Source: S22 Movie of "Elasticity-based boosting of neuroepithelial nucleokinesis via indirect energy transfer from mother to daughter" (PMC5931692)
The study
The authors use live imaging, mechanical tests and simulations to study how neural progenitor cells in the embryonic mouse cerebral wall move their nuclei. These elongated cells divide at the apical surface, and their nuclei travel toward or away from it with the cell cycle.

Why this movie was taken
It is the compressed condition of a compression experiment; a separate movie shows the uncompressed control. A piece of cerebral wall from an H2B-mCherry transgenic mouse embryo (about E13) was set in collagen gel, apical side down, in a pre-stretched silicone chamber. The chamber was then relaxed, squeezing the tissue by about 14% along one axis and stretching it by about 8% along the other. H2B-mCherry labels nuclei and chromosomes, shown in grey. The single panel is an en face confocal view of one plane 5 µm from the apical surface, every 5 min; the printed clock runs from -10 to 35 min. Magenta arrowhead: dividing mother cell; cyan and yellow arrowheads: nuclei of its two daughters. No scale bar is visible in the frames seen.

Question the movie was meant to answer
In compressed tissue, how long does each daughter nucleus stay in this plane after division?

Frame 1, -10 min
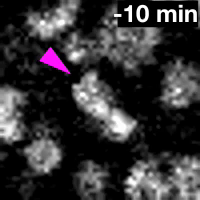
These are neural progenitors of the embryonic mouse cerebral wall, thin cells packed side by side and spanning from the apical (ventricular) surface toward the basal side. Their nuclei shuttle with the cell cycle: from other work, they approach the apical surface in G2, the cell rounds up and divides there, and the daughter nuclei move basally in G1, clearing space for the next arrivals. Both internal motors and the push or pull of crowded neighbours could drive that departure. Here the tissue has been squeezed about 14% along one axis and stretched about 8% along the other, so the experiment asks how long each daughter nucleus remains 5 µm from the surface under that lateral load.

The marked mother cell is in mitosis and has not separated its chromosomes. Its H2B-mCherry signal forms one dense bar, about two and a half times longer than wide, with no clear break along it. That fits a metaphase or late prometaphase plate seen edge-on, which would put the spindle largely parallel to the apical surface. The brighter end could include an overlapping neighbour, but it lies in line with the rest and is more simply part of the same plate. The surrounding nuclei are cut at different levels, and the dark gaps are not empty: they presumably hold unlabelled cytoplasm and the apical processes of cells whose nuclei lie deeper.

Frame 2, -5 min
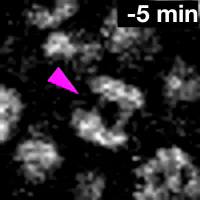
The mother cell has most likely entered anaphase, with its spindle pulling the sister chromatids apart. H2B-mCherry now marks two elongated, roughly parallel chromatin masses with a dark gap between them, where one dense plate lay 5 min earlier. The masses lie on either side of the old plate and within about 20–25° of its direction, as expected if the plate has split. Separation within one sampling interval fits anaphase, which takes only minutes in mammalian cells. Both sets lie in this en face plane, so the spindle is largely parallel to the apical surface, the usual orientation in these progenitors, and both daughters should start at a similar depth.

A fainter strand still joins the two masses at one end; it could be trailing chromatin or out-of-focus signal, and suggests that separation has only begun. A prometaphase ring cut by the plane is a less likely alternative.

No basal departure has begun, so this frame cannot yet show an effect of compression.

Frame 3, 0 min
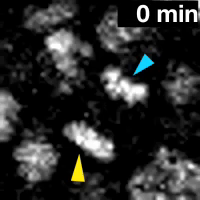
The mother cell has finished segregating its chromosomes and is in late anaphase or early telophase. H2B-mCherry now marks two separate, parallel plates, about 1.4 times farther apart than 5 min ago, and the strand that linked them is gone, with no obvious chromatin bridge. Probably spindle elongation has added to the pull of the kinetochore fibres. Finger-like projections facing the midzone from one daughter set look like trailing chromosome arms. Both sets are about a fifth brighter while keeping roughly the same length and width, so more chromatin signal is gathered in the plane. That could mean tighter packing or sets lying more squarely in focus: studies of other mammalian cells disagree on whether chromatin is densest in late anaphase or already expanding by then (PMC11346515).

Cytokinesis cannot be judged without a membrane label. Both daughters start in this plane, so their residence can be timed from here; basal departure has not begun, and compression has no readable effect yet.

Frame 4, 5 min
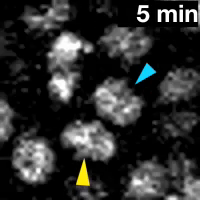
The two daughters are leaving mitosis and rebuilding interphase nuclei. Over these 5 min the compact H2B-mCherry plates have broadened into larger, dimmer, textured nuclei, so the chromatin is decondensing and the nuclei are swelling. Nuclear envelopes have probably re-formed and begun importing protein, though no envelope marker shows this. Both nuclei are notched on the side away from the sibling; in other mammalian cells, telophase nuclei often indent there, around the centrosome.

The nuclei have also moved closer together, with their centres about a quarter nearer, because the cyan-marked daughter shifted toward its sister, which hardly moved. Anaphase elongation has therefore ended. Spindle disassembly and nuclear recentring could explain the return. One nucleus behind the cyan-marked daughter moved about half as far and in a different direction, and other neighbours barely moved, so drift of the whole tissue is not the cause; a local push remains possible.

A neighbouring progenitor is probably entering mitosis. Its broad, diffuse chromatin has become a brighter elongated mass with two dense ends, nearly as long as the marked mother's plate was, which fits prometaphase or a plate seen edge-on.

Both marked nuclei remain broad in this plane, so their dimming reflects chromatin dilution more than basal departure. Residence is at least 5 min for each, too early to reveal an effect of compression.

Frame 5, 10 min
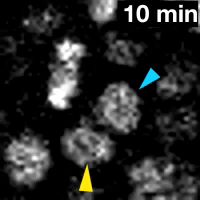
Both daughters are still rebuilding interphase nuclei, and neither has left for the basal side. The notches seen at 5 min have largely filled in, giving rounder outlines, and the H2B-mCherry texture is finer, with small dark pockets, as expected if chromatin keeps decondensing. The larger dark area in the yellow-marked nucleus could be a re-forming nucleolus, but no marker confirms that.

Swelling has slowed, since the nuclear profiles are about as large as before. The sisters' spacing is also nearly unchanged, so their approach has stopped. They shifted slightly together, which suggests local tissue movement.

Around them, traffic continues: a brighter nucleus has appeared at the edge of the field, perhaps arriving apically, while some neighbours' sections have faded or shrunk, perhaps moving out of the plane. The neighbour entering mitosis keeps its chromatin in one bright bar of about the same length, now with more signal filling the stretch between its dense ends. That fits chromosomes gathering into a metaphase plate seen edge-on, like the marked mother's at -10 min, and gives no sign of separation.

Each daughter's residence is now at least 10 min, but without the control this cannot yet be called a compression effect.

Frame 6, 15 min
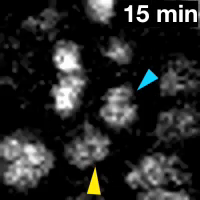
Both daughters are probably starting to leave this plane. Over these 5 min the H2B-mCherry section of the cyan-marked nucleus has lost about a third of its area and gained a waist; the yellow-marked one has lost about a quarter and become ragged, with a faint taper on the side facing its sister. Decondensation alone should spread a nucleus out while it dims, yet both sections shrank without growing much dimmer or brighter on average, and each lost about 30% of its total signal. Each nucleus is therefore probably being cut nearer its end. Basal movement is the likely direction, although one plane cannot show it, and squeezing or reshaping by neighbours could also contribute. The sisters' spacing is almost unchanged, so any displacement is mainly in depth. Each has now stayed at least 15 min, and neither is clearly ahead.

The mitotic neighbour still holds its chromatin in a single bright bar of the same length, turned slightly in the plane, so it remains before anaphase. A nucleus beside the yellow-marked daughter has broadened in section, possibly because it is moving apically, so crowding here probably persists.

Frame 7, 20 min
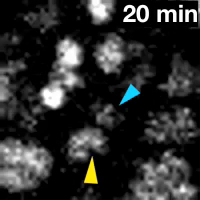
The cyan-marked daughter is now clearly leaving this plane, probably basally, while most of its sister's section stays. Its H2B-mCherry section has shrunk to a faint, patchy remnant, about a fifth of its area 5 min ago and too abrupt a loss for chromatin decondensation alone, so the plane probably cuts only the tip of the nucleus. The yellow-marked nucleus has become kidney-shaped and slightly brighter for its size, but its section is somewhat smaller again, so it too may be slipping away, only more slowly. The sisters are therefore departing asynchronously despite starting together, so cell-specific motors or local contacts probably matter alongside tissue-wide load. In other mouse cortex studies, the daughter that inherits the mother's basal process moves basally more directly than its sister (PMC4309187); no membrane label shows which daughter did so here.

A neighbouring nucleus beyond the cyan-marked daughter has enlarged and brightened, probably arriving apically, which would maintain crowding.

The mitotic neighbour's chromatin bar keeps its length and brightness but has swung further in the plane, with two dense ends and a thinner middle. Its spindle is probably still turning before anaphase.

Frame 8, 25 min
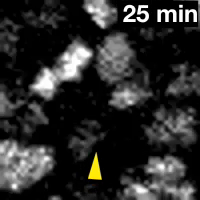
The second daughter is now following the first out of this plane, so the sisters lose their main nuclear sections about one interval apart. The cyan-marked nucleus has lost its remnant and its arrowhead, giving it a residence of between 20 and 25 min. The yellow-marked nucleus, compact at 20 min, is reduced to faint, patchy H2B-mCherry signal in roughly the same place. Fading without much sideways travel fits movement in depth, probably basal, with only the nuclear end still cut by the plane; its residence is at least 25 min. Without the control, neither duration shows a compression effect.

The space they vacated is presumably occupied by unlabelled cytoplasm and processes. A compact nucleus has appeared near the cyan-marked daughter's former position and is probably a neighbour moving apically, though a displaced daughter cannot be fully excluded at this sampling.

The mitotic neighbour's chromatin is still one bar of unchanged length, but has turned by about 30° in the plane since 20 min. This fits a metaphase plate carried round by a rotating spindle; cell or tissue rotation could contribute, although nearby nuclei show no matching swirl.

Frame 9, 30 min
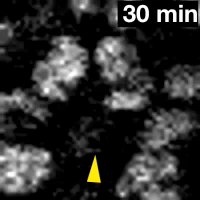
The yellow-marked daughter has almost finished leaving this plane. Its H2B-mCherry signal, already patchy at 25 min, is now a fainter scatter in the same place, so the plane probably grazes only the last end of a nucleus moving basally. Most of its section disappeared between 20 and 25 min, and this tail is going more slowly, perhaps because the trailing end is tapered. Its residence is at least 30 min if this trace counts, against 20 to 25 min for its sister.

No nucleus has filled the vacated space at this depth. Around it, several sections have enlarged, including one near the mitotic neighbour, probably as nuclei move apically.

The mitotic neighbour has probably begun anaphase. Its narrow chromatin bar has widened by about half and dimmed, with little change in length, much as the marked mother's plate broadened when her chromatids began to part at -5 min. The two sets are not resolved here, so a plate tilting in the section is the main alternative. The change is across the plate, as expected if the spindle pulls sisters apart along the surface.

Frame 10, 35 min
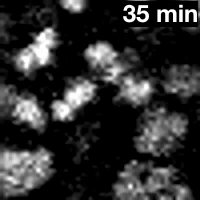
A neighbouring progenitor has probably reached late anaphase as the first family clears the plane. Its broad H2B-mCherry mass at 30 min has been replaced by two bright, elongated, nearly parallel plates on either side of its former position, with a wide, nearly empty gap between them. They are about as far apart as the marked sisters were at 0 min, and parallel to the bar at 25 min, so the spindle lies largely along the apical surface. One set now lies close to the sites both marked daughters vacated, so new daughters are being produced beside the freed space. Unrelated nuclei shifting between frames cannot be fully excluded.

Beyond the cyan-marked daughter's former site, chromatin that was textured and nuclear at 30 min is now bright and lumpy, in a line of two joined masses. One or two more progenitors have probably entered mitosis, though whether this is one plate or two neighbouring cells is unclear.

The yellow-marked daughter has effectively left, probably basally: its arrowhead is gone, though a faint trace like that at 30 min persists. Its residence is thus about 30–35 min, against 20–25 min for its sister. This pair shows asynchronous departure, but only comparison with uncompressed tissue can show whether compression changed its timing in either direction.

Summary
Neural progenitors of the mouse cerebral wall divide at the apical surface, then must clear their nuclei basally so that others can arrive. Here this happens in laterally squeezed tissue. The marked mother's H2B-mCherry chromatin formed a plate seen edge-on at -10 min, began separating by -5 min, and formed two parallel sister plates by 0 min, with the spindle lying largely in the plane of the surface. By 5–10 min both daughters were rebuilding rounded, decondensed nuclei, and they had drawn closer together. Both sections began shrinking by 15 min. The cyan-marked nucleus was a remnant at 20 min and gone by 25 min. The yellow-marked nucleus kept a substantial section until 20 min, faded by 25 min and left only a trace at 30–35 min. Fading with little sideways travel suggests movement in depth, presumably basal.

Nearby, a second progenitor went through the same sequence: its chromatin condensed into a bar by 5 min, held that form until 25 min while turning in the plane, broadened at 30 min and formed two parallel sets at 35 min. This is ordinary mitosis, from prometaphase or metaphase to late anaphase. One or two more cells probably entered mitosis by 35 min.

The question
After division at 0 min, the cyan-marked daughter stayed in this plane for 20–25 min and the yellow-marked daughter for about 30–35 min, taking the last arrowhead as the end. The frames at 0, 20, 25, 30 and 35 min show this. If residence ends when a nucleus falls below half its largest section, the values are about 15–20 and 20–25 min, because each nucleus ends as a faint remnant. A trace at the yellow-marked site persists at 35 min and could belong to another nucleus.

The authors' uncompressed control movie, read the same way, gives 30–35 and 50–55 min by arrowheads, or about 25–30 and 40–45 min by half-section. So in these two examples both compressed daughters left sooner, not later, than their control counterparts. That direction is compatible with squeezed surroundings pushing nuclei out, but neither movie measures a force.

The movie answers the residence question fairly clearly for this one pair, within 5 min sampling. One pair per condition, chosen by the authors, cannot show that compression caused the difference; that needs many pairs.

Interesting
1. The sisters left about 5–15 min apart despite starting together. The control pair was also staggered, by about 15–25 min, so compression is not needed for the delay. In other mouse cortex studies the daughter inheriting the basal process moves basally more directly than its sister (PMC4309187), which could explain it; unequal local crowding is an alternative. I am confident of the delay, not of its cause. Membrane labelling with 3D imaging of many pairs, compressed and uncompressed, would test it.

2. The neighbouring cell's chromatin plate turned by roughly 45–50° in plane between 15 and 25 min, then separated across the newer axis by 35 min. Its spindle probably rotated. The marked mother's division axis lay nearly at right angles to this one (about 75° apart), so the two cells did not simply align with one load axis. I am fairly sure of the rotation; any link to load is a guess, since the compression axis is not shown. Spindle labelling under different load directions would test it.

3. The yellow-marked daughter's site held no substantial nucleus from 25 to 35 min, although mitotic chromatin came to lie close by. A rounded mitotic neighbour's cytoplasm may have taken the space. I am fairly sure of the gap, unsure of its occupant. A membrane label would identify it.

